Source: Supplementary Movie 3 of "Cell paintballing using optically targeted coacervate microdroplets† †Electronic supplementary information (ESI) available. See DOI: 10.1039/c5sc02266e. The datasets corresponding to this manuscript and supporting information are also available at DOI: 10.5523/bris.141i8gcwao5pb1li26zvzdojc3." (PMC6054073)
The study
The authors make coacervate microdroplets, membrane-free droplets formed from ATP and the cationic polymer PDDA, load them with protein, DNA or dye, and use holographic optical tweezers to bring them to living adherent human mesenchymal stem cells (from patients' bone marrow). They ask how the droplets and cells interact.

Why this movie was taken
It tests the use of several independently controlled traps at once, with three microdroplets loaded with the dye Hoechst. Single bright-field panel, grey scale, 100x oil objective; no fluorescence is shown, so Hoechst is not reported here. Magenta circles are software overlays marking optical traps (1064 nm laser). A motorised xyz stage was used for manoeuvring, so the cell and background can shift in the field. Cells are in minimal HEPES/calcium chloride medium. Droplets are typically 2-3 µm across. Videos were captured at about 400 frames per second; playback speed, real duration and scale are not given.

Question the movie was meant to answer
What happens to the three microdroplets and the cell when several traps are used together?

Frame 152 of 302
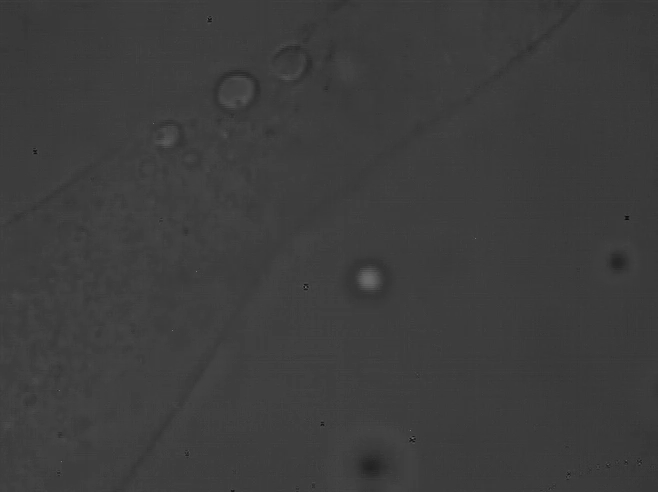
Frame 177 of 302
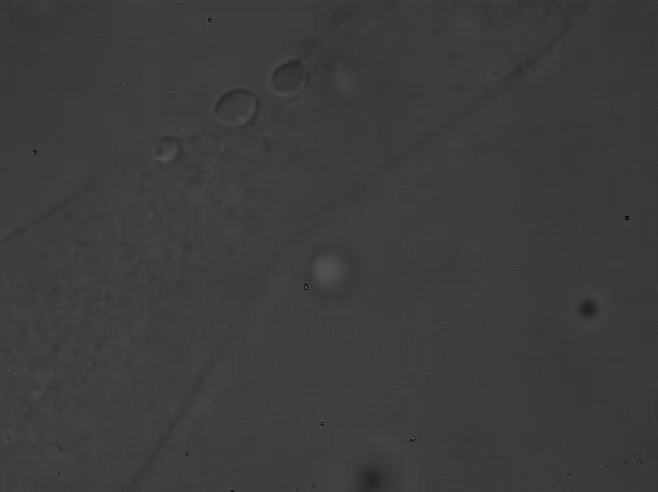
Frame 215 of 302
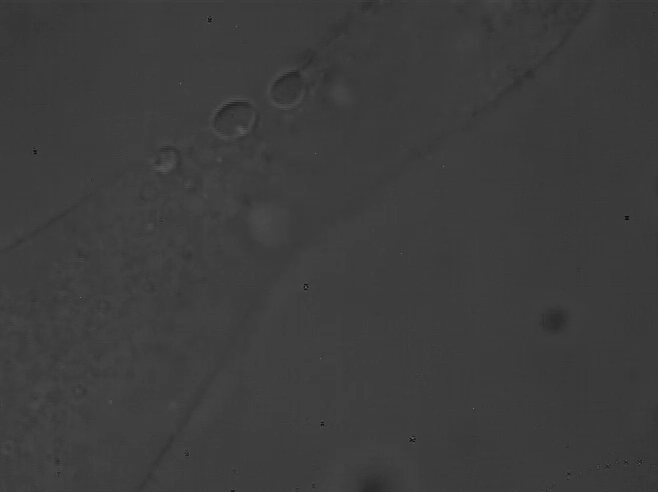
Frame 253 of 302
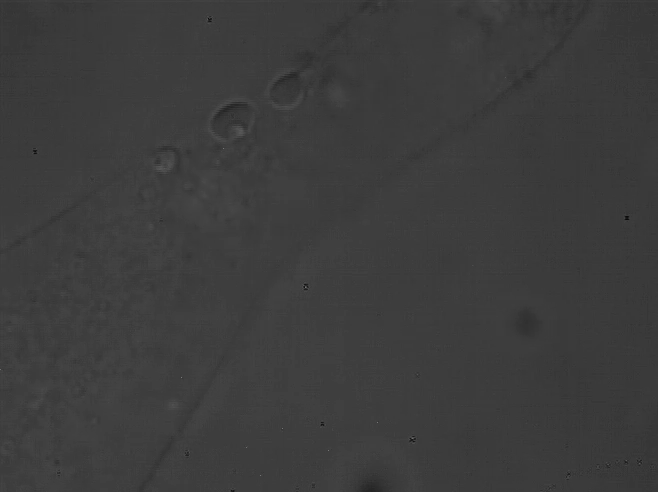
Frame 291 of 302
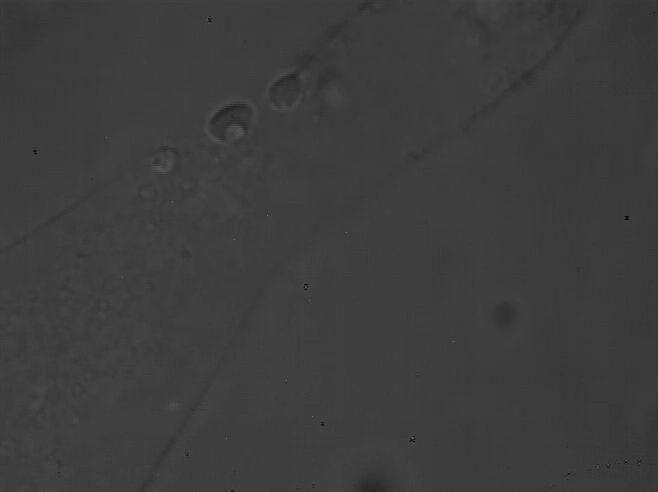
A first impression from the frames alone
A rounded pocket grows inside the attached middle droplet at one fixed, cell-facing site, with contrast opposite to the droplet on both sides of the focus change. In the frames, a small dark notch sits on the inner edge of the bright droplet at 147-152. By about 173 the droplet interior is dark and a bright spot lies at the same site. The spot then enlarges slowly, mostly after 253, until the droplet looks like a thick crescent around a rounded pocket. Nearby granules and the smallest droplet change contrast far less during the late growth. Inference: opposite contrast through the focus change is what a lower-index, water-rich vacuole would give, and a seed was probably present as soon as the droplet came into focus. Established: coacervates in other systems form vacuoles when driven out of equilibrium. The trap markers had gone before this growth, so continued laser heating is a less likely driver if the lasers were off. Loss of ATP, PDDA or dye to the cell, or water entry at the contact, are possible drivers. A cell vesicle or membrane bulge under the droplet is the main alternative.

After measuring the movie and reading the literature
Clear pocket grows inside a cell-attached polymer droplet
In two of seven polymer droplets filmed sticking to living stem cells, a pale pocket appeared and left the droplet as a crescent, but the films cannot say whether the pocket is water or part of the cell, or whether touching the cell caused it.

What could not be tested comes first: nothing in these movies labels membrane, PDDA or water, and no droplet on bare glass or fixed cells was filmed. Cause and content are therefore open.

Liquid droplets of ATP and the positively charged polymer PDDA were placed on living stem cells. Of seven that attached across three movies, two became crescents round a pale pocket: one of three in movie 3, one of one in movie 2, none of three in movie 1. In movie 3 the pocket's thresholded area grows from 35 to 98 pixels between frames 188 and 302, while the cell shifts by at most 0.35 pixel.

Focus alone explains this poorly. The same droplet's interior fell by about 32 grey levels in the real focus sweep; during growth its neighbour changes by about 2. In movie 2 the crescent forms while a distant cell edge keeps its contrast. Compression makes growth stepwise, with a refresh at frame 239, so rates are unreliable.

Several results weaken the first reading. The early dark notch and later bright spot lie 5-6 pixels apart. The smallest droplet is bright while the middle one is dark, so opposite contrast need not mean lower refractive index. Growth starts well before 253. In movie 2 the pocket opens towards the cell edge, and a faint arc is present before contact.

The paper describes only fusion and membrane patches. Yet Supplementary Fig. 8B prints, without comment, a green crescent of eGFP around a round area dark in both eGFP and cytoplasm stain. That favours a fluid-filled space over a bulge of cytoplasm, but it is one still, of another droplet, and the space could be a cell vacuole.

I favour a water-rich vacuole at just under even odds. PDDA/ATP droplets are known to become water-filled vesicles when another polyanion binds them, and the authors suppose PDDA binds anionic membrane sugars; joining the two is inference. The main rival is coacervate wetting a cell structure, which the same material does on liposomes. What is left as new is the time course of a pocket in a droplet attached to a living cell, seen clearly in one droplet with one related case. Confocal stacks with a membrane dye and labelled PDDA would decide.

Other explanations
(a) Wetting or wrapping round a cell structure: membrane, bleb, ruffle, or a fluid-filled cell vacuole capped by coacervate (about 36%). FOR: pocket lies at the rim; left rim of the middle droplet moves out about 10 px; PDDA/ATP shows all wetting states on liposomes (PMC9354246); condensates ruffle membranes (PMC10203268); the dark hole in Supp. Fig. 8B sits inside red-stained cytoplasm. AGAINST: no neck or membrane line seen; a plain cytoplasm bulge should be red in Fig. 8B. (b) A second high-index droplet or granule at another height (about 7%). FOR: smallest droplet bright in the same frames. AGAINST: slow growth with surrounding crescent. (c) Focus drift, lensing or compression (about 7%). FOR: late dimming of the right droplet, refresh at 239. AGAINST: 2.3-3.1 fold area rise with small neighbour change; growth on both sides of the refresh. (d) Laser-heated vacuole (about 3%). FOR: droplets had been trapped. AGAINST: markers gone before growth, and in movie 2 the droplet moves away from the marker; but markers are overlays and power is not recorded.

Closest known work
Nearest: PMC9910039 (passages opened): PDDA/ATP droplets become water-filled vesicles on adding polyoxometalate polyanion or SDS, and charge mismatch gives vacuoles. Same material and outcome type; trigger is a reagent, not a cell. What is left as new: a time course of a pocket growing in a droplet attached to a living cell. PMC9354246 (passages opened): PDDA/ATP on liposomes, all wetting states including endocytosis; no pocket in passages read. PMC10203268 (passages opened): hollow glycinin condensates after a salinity shift, wetting and ruffling; model membranes. PMC11558145 (passages opened): peptide coacervates on HeLa and HepG2 cells, adhesion, sinking, cup, engulfment; no pocket in passages read. PMC10275875 (passages opened): growing and bursting vacuoles in enzyme-treated DNA droplets; no cell. PMC6941959 (not opened; abstract opening): Ru-polyoxometalate turns polymer/nucleotide droplets into vesicles. Searches 18-20, 25-27, 31, 32, 37 found no report of a vacuole growing in a coacervate on a living cell; they cover titles and abstracts only.

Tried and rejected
Dark-area and hull measures of the middle droplet jumped when rim and interior merged at about 272. Outline tracking cut inside the right rim before 284 and then jumped, so it is not evidence of swelling. The first spot detector merged pocket and rim before 234. Gradient-edge width jumped from 7 to 16 px at 272 when it switched edges. Granule texture is a weak focus control. Registration over the focus sweep (4 px) may reflect contrast change. One display failed, redone in a check. Seconds were not derived: playback rate unknown. Free droplets are a weak negative because their focus differs.

